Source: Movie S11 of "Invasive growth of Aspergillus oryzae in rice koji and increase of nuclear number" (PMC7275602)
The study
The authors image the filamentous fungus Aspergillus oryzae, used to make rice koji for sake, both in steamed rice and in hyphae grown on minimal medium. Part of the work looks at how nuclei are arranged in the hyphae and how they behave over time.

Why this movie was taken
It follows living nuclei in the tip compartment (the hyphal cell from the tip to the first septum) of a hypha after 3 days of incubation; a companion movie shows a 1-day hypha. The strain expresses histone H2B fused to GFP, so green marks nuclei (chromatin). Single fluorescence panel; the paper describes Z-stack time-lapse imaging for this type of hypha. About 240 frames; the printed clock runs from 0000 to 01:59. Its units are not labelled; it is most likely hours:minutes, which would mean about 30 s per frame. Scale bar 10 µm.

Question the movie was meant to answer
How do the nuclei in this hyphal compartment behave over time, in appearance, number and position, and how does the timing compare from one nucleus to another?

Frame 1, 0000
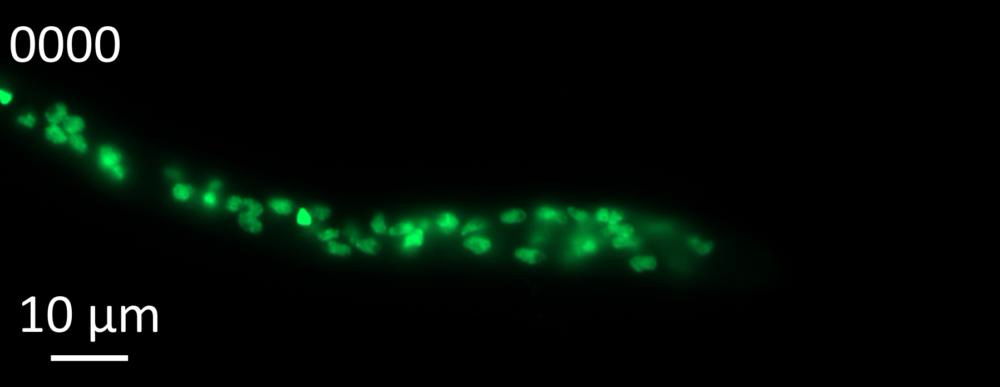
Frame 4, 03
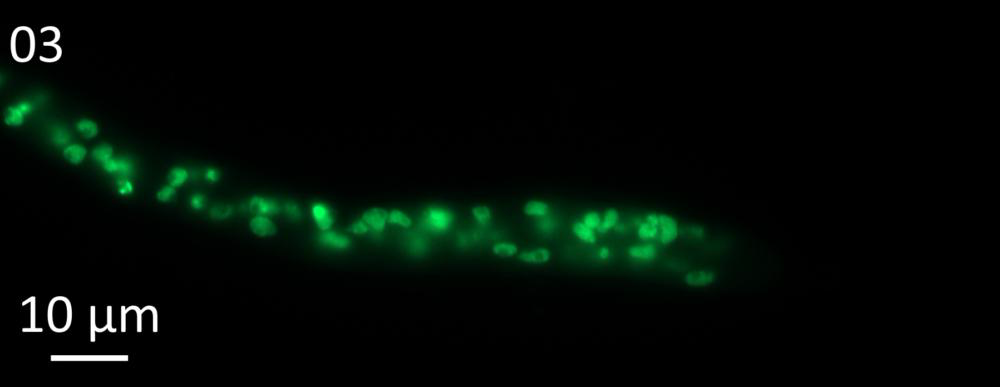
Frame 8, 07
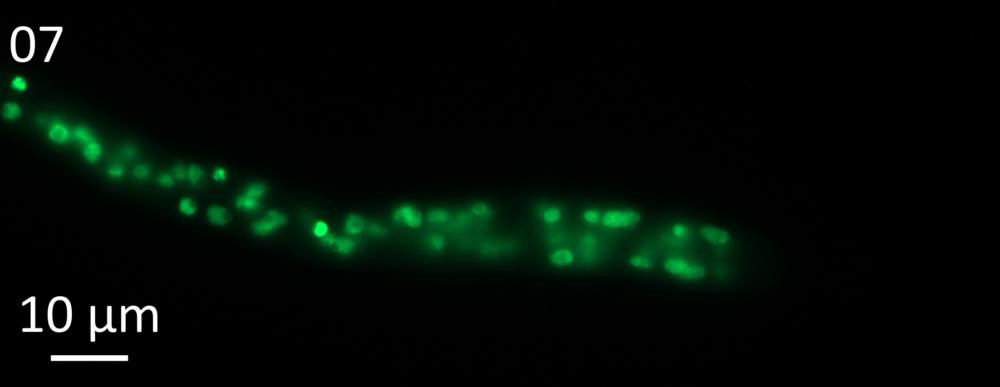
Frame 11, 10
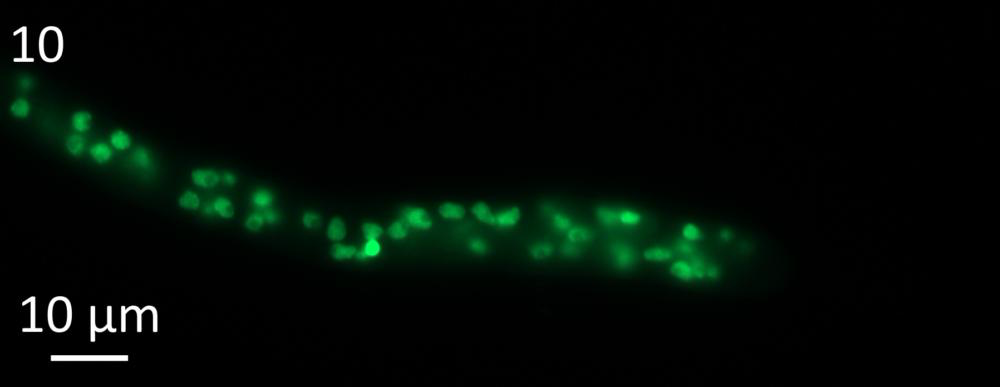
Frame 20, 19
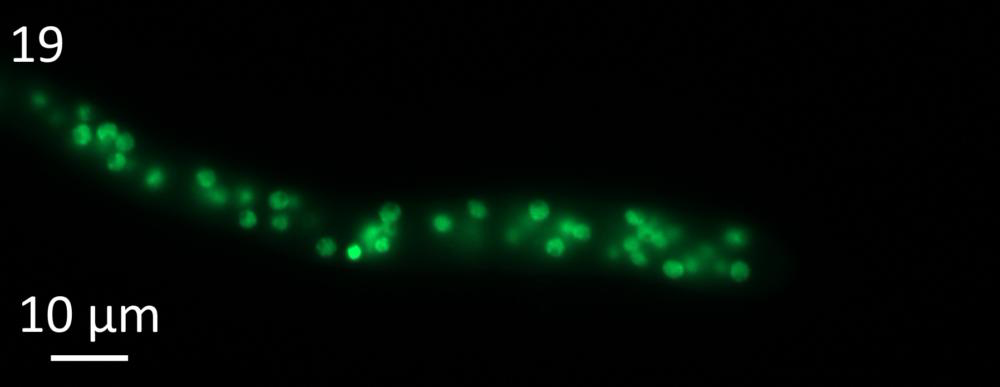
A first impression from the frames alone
A minority of dense, bright nuclei do not follow the shared mitosis. Frames: small, uniformly bright bodies lie among ordinary notched nuclei throughout. At 50-51 two stay round while their neighbours are lobed, and bright compact bodies persist to 55 without visible splitting. One rear body took a crescent shape at 08-09. They appear more often in the rear half. Inference: these may be arrested, degenerating or import-deficient nuclei that ignore a signal shared through the same cytoplasm. Nuclear autophagy is known in this species in basal cells, so finding the process in a growing tip cell would be notable.

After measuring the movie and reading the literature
Small bright nuclei condense with neighbours; splitting unproven
A few nuclei in this many-nucleus fungal cell really are smaller and brighter than the rest, and the two said to ignore the shared division condensed at the same time as their neighbours, but whether either of them then split cannot be told from this movie.

What cannot be shown comes first: none of the three dense bodies followed up to mitosis (0 of 3) could be traced with certainty to daughters. The movie supports a statement about condensation, not about division.

The file is most simply two focal planes of one two-hour recording at one frame per minute: the clock restarts at frame 121, frames 120 apart correlate at 0.89-0.98, and mitosis falls at clock 50-54 in both halves.

Small bright nuclei are real. Before mitosis 21 of 1196 isolated in-focus detections exceed 1.8 times the local median peak, with about two-thirds of normal area and 1.35 times normal signal, all in the rear half; after mitosis 79 of 1739, some in front. These are repeated sightings of a few nuclei. Before mitosis they form a smooth tail, and one linked over clock 32-49 is notched or crescent-shaped.

The claim that they ignore the mitotic signal fails on its own two examples. P halves its area (103 to 53 px) and doubles its peak between 49 and 50; Q compacts between 48 and 50. In that minute 13 of 14 paired ordinary nuclei also shrank, though less. So 2 of 2 condense on time.

Evidence for the first reader remains. At clock 50 only these sizes, 53 and 64 px, fall below 67 px among 29 isolated nuclei, and the bodies look round beside lobed neighbours. A doublet lies near P at 53-54, but a control finds such doublets near 14-61% of rear nuclei in interphase, and Q has none. Detections rise only 1.39-fold across mitosis, not twofold; crowding may explain that, but universal division is not shown.

One compact body, in-focus area about 0.55 and signal about 1.5-2.7 times normal, is linked over clock 80-112 and supplies 18 of 19 sightings of the strictest class. It could be a nucleus that condensed without splitting. It was not traced back through mitosis, and compaction alone inflates measured signal somewhat. Less-bleached nuclei from the rear could contribute.

Nothing seen resembles nucleophagy, which ends with histone signal spread through a vacuole, and undiminished H2B argues against import failure; neither was tested with a marker.

The source paper says its resolution could not show all nuclei entering mitosis together; I found no mention of these nuclei. Unequal histone label in one cytoplasm is known in A. nidulans, unequal division in a mutant. No opened companion movie can test it. Verdict: real heterogeneity; escape from the signal not supported; failure to split open.

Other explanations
1. A few nuclei condense but fail to split, leaving one compact nucleus with doubled histone (about 22%). For: one post-mitotic body with signal 1.5-2.7x at in-focus area about 0.55; Q without a doublet and P, Q unusually compact. Against: that body was not traced back to a mitotic nucleus; only one such body dominates (18 of 19 sightings); compaction raised P's measured signal by about 18% by itself (17,238 to 20,278); ratios depend on focus.

2. Degenerating nuclei or nucleophagy (about 5%). Against: none seen dispersing; in this species it is described mainly in basal cells and ends with H2B signal spread through a vacuole. No Atg8 marker, so not excluded.

3. Import-deficient nuclei (about 3%). Against: H2B signal equal or higher. No import marker.

4. Overlap, focus or clipping for the whole class (about 5%). Clipping is present early (27-123 saturated pixels in sampled plane-1 frames up to 25), but isolated unclipped bodies are tracked in both planes.

5. Less-bleached nuclei arriving from the rear (about 5% as main cause). Could help explain rear bias and the rising excess; does not explain small size. Not separable here.

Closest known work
Nearest: PMC6095493 (A. nidulans, passages opened): histone H1 moves between nuclei of one compartment stochastically, giving unequal label. Same: unequal histone label in one cytoplasm. Differs: H1, not linked to compact size.

PMC7275602 (source, passages opened): same movie, synchronous mitosis; no account of compact bright nuclei found.

PMC12456952 (eLife 2025, passages opened): same H2B-GFP strain; smaller nuclei in thick hyphae, no GFP-histone intensity difference between thick and thin hyphae. Differs: compares hyphae, not outlier nuclei within one.

PMC4492595 (A. nidulans Src1, passages opened): in the deletion mutant some nuclei divide and others do not, and a daughter can turn mitotic-like again; called rarely seen in wild type. Differs: mutant.

PMC3004950 (A. oryzae, passages opened): whole-nucleus autophagy in basal cells, ending in dispersal.

PMC11335778 (nucleophagy; search abstract only).

What is left as new: compact, brighter nuclei in a growing wild-type tip compartment, including one compact for about 30 min after mitosis; its cause is untested.

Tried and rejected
The doublet at P's position at 53-54 was first taken as a sign of division; rejected after a check, since interphase frames meet the same criterion for 14-61% of rear nuclei and Q does not meet it. A first outlier count picked up the scale-bar label; masked. The rise in dense-body share across mitosis was dropped as evidence of division: the threshold is relative and nuclei shrink. Automated links over long spans jump between bodies; the clock 80 track probably switches nucleus after 115, and the track from 59 to 79 is too broken to extend it back. Re-expansion of that body at 100-111 was considered and dropped: in-focus area stayed at 0.53-0.57. Fisher tests are not used as nucleus-level evidence.

